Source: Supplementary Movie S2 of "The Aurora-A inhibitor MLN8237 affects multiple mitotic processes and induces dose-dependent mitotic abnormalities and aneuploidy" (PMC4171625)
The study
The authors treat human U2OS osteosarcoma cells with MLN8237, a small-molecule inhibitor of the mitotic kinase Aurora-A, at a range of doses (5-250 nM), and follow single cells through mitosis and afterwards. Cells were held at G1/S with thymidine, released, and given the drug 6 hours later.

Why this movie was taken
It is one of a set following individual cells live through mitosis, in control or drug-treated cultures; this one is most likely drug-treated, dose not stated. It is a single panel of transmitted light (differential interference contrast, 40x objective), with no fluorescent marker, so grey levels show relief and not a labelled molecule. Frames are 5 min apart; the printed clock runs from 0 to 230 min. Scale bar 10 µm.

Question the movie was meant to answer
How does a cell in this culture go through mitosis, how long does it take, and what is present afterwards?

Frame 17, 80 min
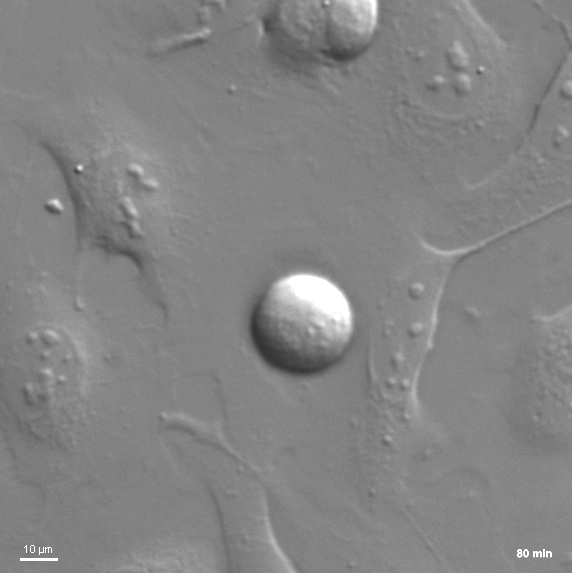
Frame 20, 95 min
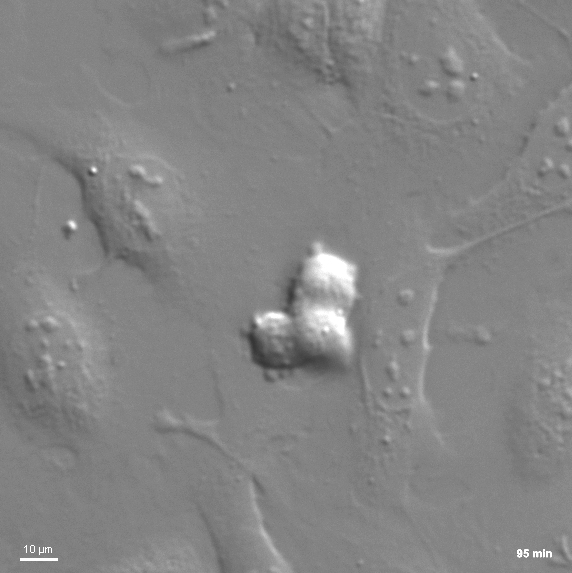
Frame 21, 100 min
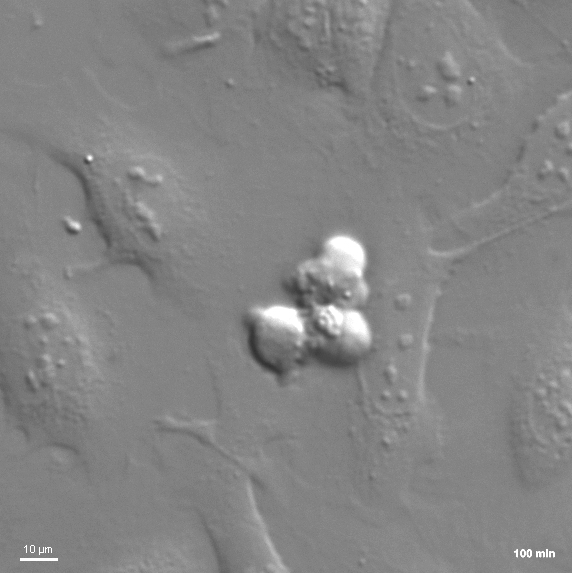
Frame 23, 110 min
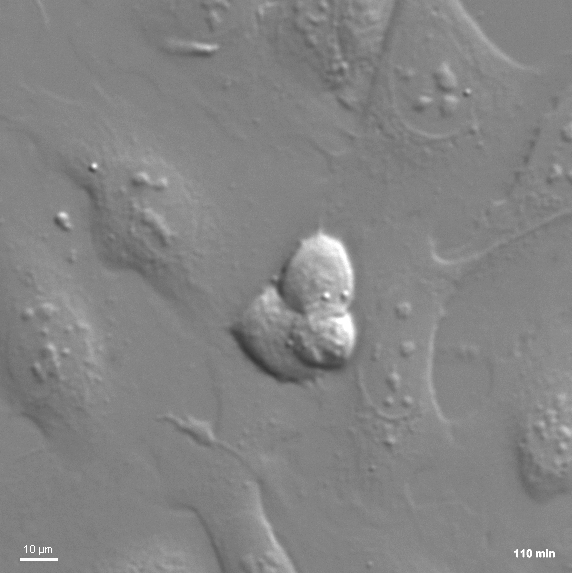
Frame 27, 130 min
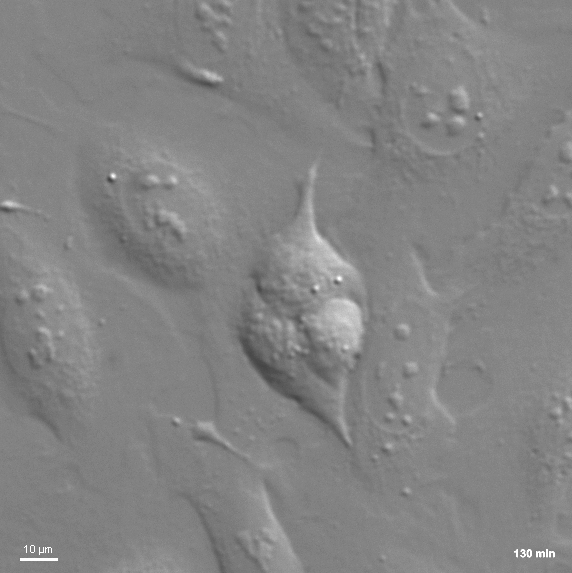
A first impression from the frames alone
The two first furrows both flank the lower right lobe, so the upper-left border may be a later contact and not a furrow. Seen: at 95 min the lobes form an L, with the lower right lobe at the corner and one constriction toward each of the other two. The upper and left lobes meet only at the inner corner. By 100-105 min the lobes have swung into a triangle. The long upper-left border seen from about 159 min could therefore be two daughters touching, while the hard-to-follow upper-right border is one of the two original furrows. This revises the notes, which treated the upper-left border as the furrow at risk. Inference: the fate of the upper-right border decides between three cells and two, and the L points to poles at unequal angles or an unequal chromosome array.

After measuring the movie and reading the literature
Which gap opens first in a three-way division
In the one drug-treated cell seen dividing three ways here, the three lobes briefly form an L, and in that single frame the deepest dent is between the L's two arms, so that border cannot be dismissed as cells that only touched later, although one image plane every 5 minutes cannot show whether it had its own furrow.

First, what is missing. Whether the upper-left border had its own contractile ring cannot be tested here: there is no marker, one focal plane, and furrowing begins between two frames 5 min apart. Everything below rests on 1 of 1 three-lobed cells, and the key measurement on one frame.

The L is real. At 95 min the lower right lobe sits at the corner, at about 100 deg between the other two; by 105 min the arms have swung closer and their contact is lengthening. So the outer part of the upper-left border is contact, as the first reader suspected, though it exists by 105-110 min rather than 159 min.

The step from there to 'not a furrow' is not supported. At 95 min the surface between the upper and left lobes lies 24-26 px (6-7 um) inside the earlier round outline, against 9-11 px on the right and 5-7 px at the bottom, and is deepest in 54 of 54 analysis settings. DIC shading gives 4-8 px in the same sector of the round cell, leaving about 4-5 um.

Several results count against reading more into this. An unfiltered version of the test failed in the round cell. The lead is gone soon after: upper-left is deepest in 17 of 27 settings at 100 min and 4 of 27 at 105 min, when the bottom notch is deeper. A control cell also reads unequal on its two sides. And two rings on a bent row of three would share the same inner corner. The reader's two-ring model and a tilted Y both remain possible.

Granules seen in or beside the corner lobe at 95 min are later found only in the other two lobes, which suggests wide necks, but their identity across frames is inferred.

Whether three cells or two result is undecided. The upper-right border is clear at 135 min and at null relief by 215-230 min, but then runs close to the DIC shear direction, where the optics show almost nothing.

The source paper prints this cell with the L, labels three daughters, and reports rejoining in another tripolar cell. One-sided furrows between asters are known in multinucleate cells. No other movie supplied has a tripolar division. This is an ordinary uneven tripolar division and a modest correction to the proposed reading.

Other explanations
1. Two rings only, both flanking the corner lobe (first reader). For: L outline; flank notches clear at 100-105 min; the shared inner corner would be deep anyway. Against: at 95 min the outer sides of both supposed rings are only slightly dented. But rings can be uneven: the S1 control reads 21 and 11 px. Not excluded, about 25%.
2. Tilted symmetric Y seen in projection. For: lower edge of the corner lobe blurred at 95 min; the paper measures spindle tilt at 5-20 nM (Figure 6). Against: lobes nearly all in focus by 105 min. Not excluded without z, about 20%.
3. Shading artefact of DIC. For: the unfiltered test failed in the round cell for this reason. Against: filtered depth at 95 min is 24-26 px against 4-8 px in the round cell, and the corner is visible by eye. Cannot explain the L itself.
4. Upper-right border later lost (two cells rather than three). Clear at 135 min. At 215-230 min its relief (4.0-4.7) is at the null 95th percentile (4.5-5.1), against 23-35 and 19-27 for the other borders. It then lies at 45-52 deg, near the DIC shear of 55-57 deg, where DIC is nearly blind. Neither shown nor excluded.
5. Blebbing: present at 95-100 min, but three lasting lobes follow.

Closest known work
Nearest opened: the source itself, PMC4171625, same cell and L printed, rejoining described in another cell. Left as new: only that the upper-left dent leads at 95 min in one cell.
Nearest in mechanism: PMC7349700 and PMC9016623 (passages read): unilateral furrows in multinucleate Dictyostelium ingress between asters, meet and fuse; the first cites such furrows in electrofused PtK1 cells. Same: one-sided ingression between asters. Differs: organism, multinucleate cells, labelled cortex.
PMC2289843 (passages read): multipolar cancer-cell mitoses, near-random segregation, product number need not match poles. Differs: chromosomes, not furrows.
PMC6422193 (passages read): Aurora-A inhibition with extra centrosomes gives multipolar or abortive division. Differs: no furrow geometry.
PMC6721694, PMC2719800: search listings only, not opened.

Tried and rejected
Threshold masks leaked at frames 20 and 23. First ray test was faulty (undefined centres). Second, unfiltered, failed its round-cell null through DIC shading; not used for this cell. The filtered version has a small null and is the one kept. Pseudo-relief streaked; used only to place lobe centres. My earlier figure of 8 um for the upper-left dent was a hand-placed point and too large; replaced by 6-7 um raw, about 4-5 um above null. Late border relief: frames 28-41 dropped because the null contains real edges; frames 44-47 cannot separate rejoining from DIC blindness. The filtered test was not run on the control cell.

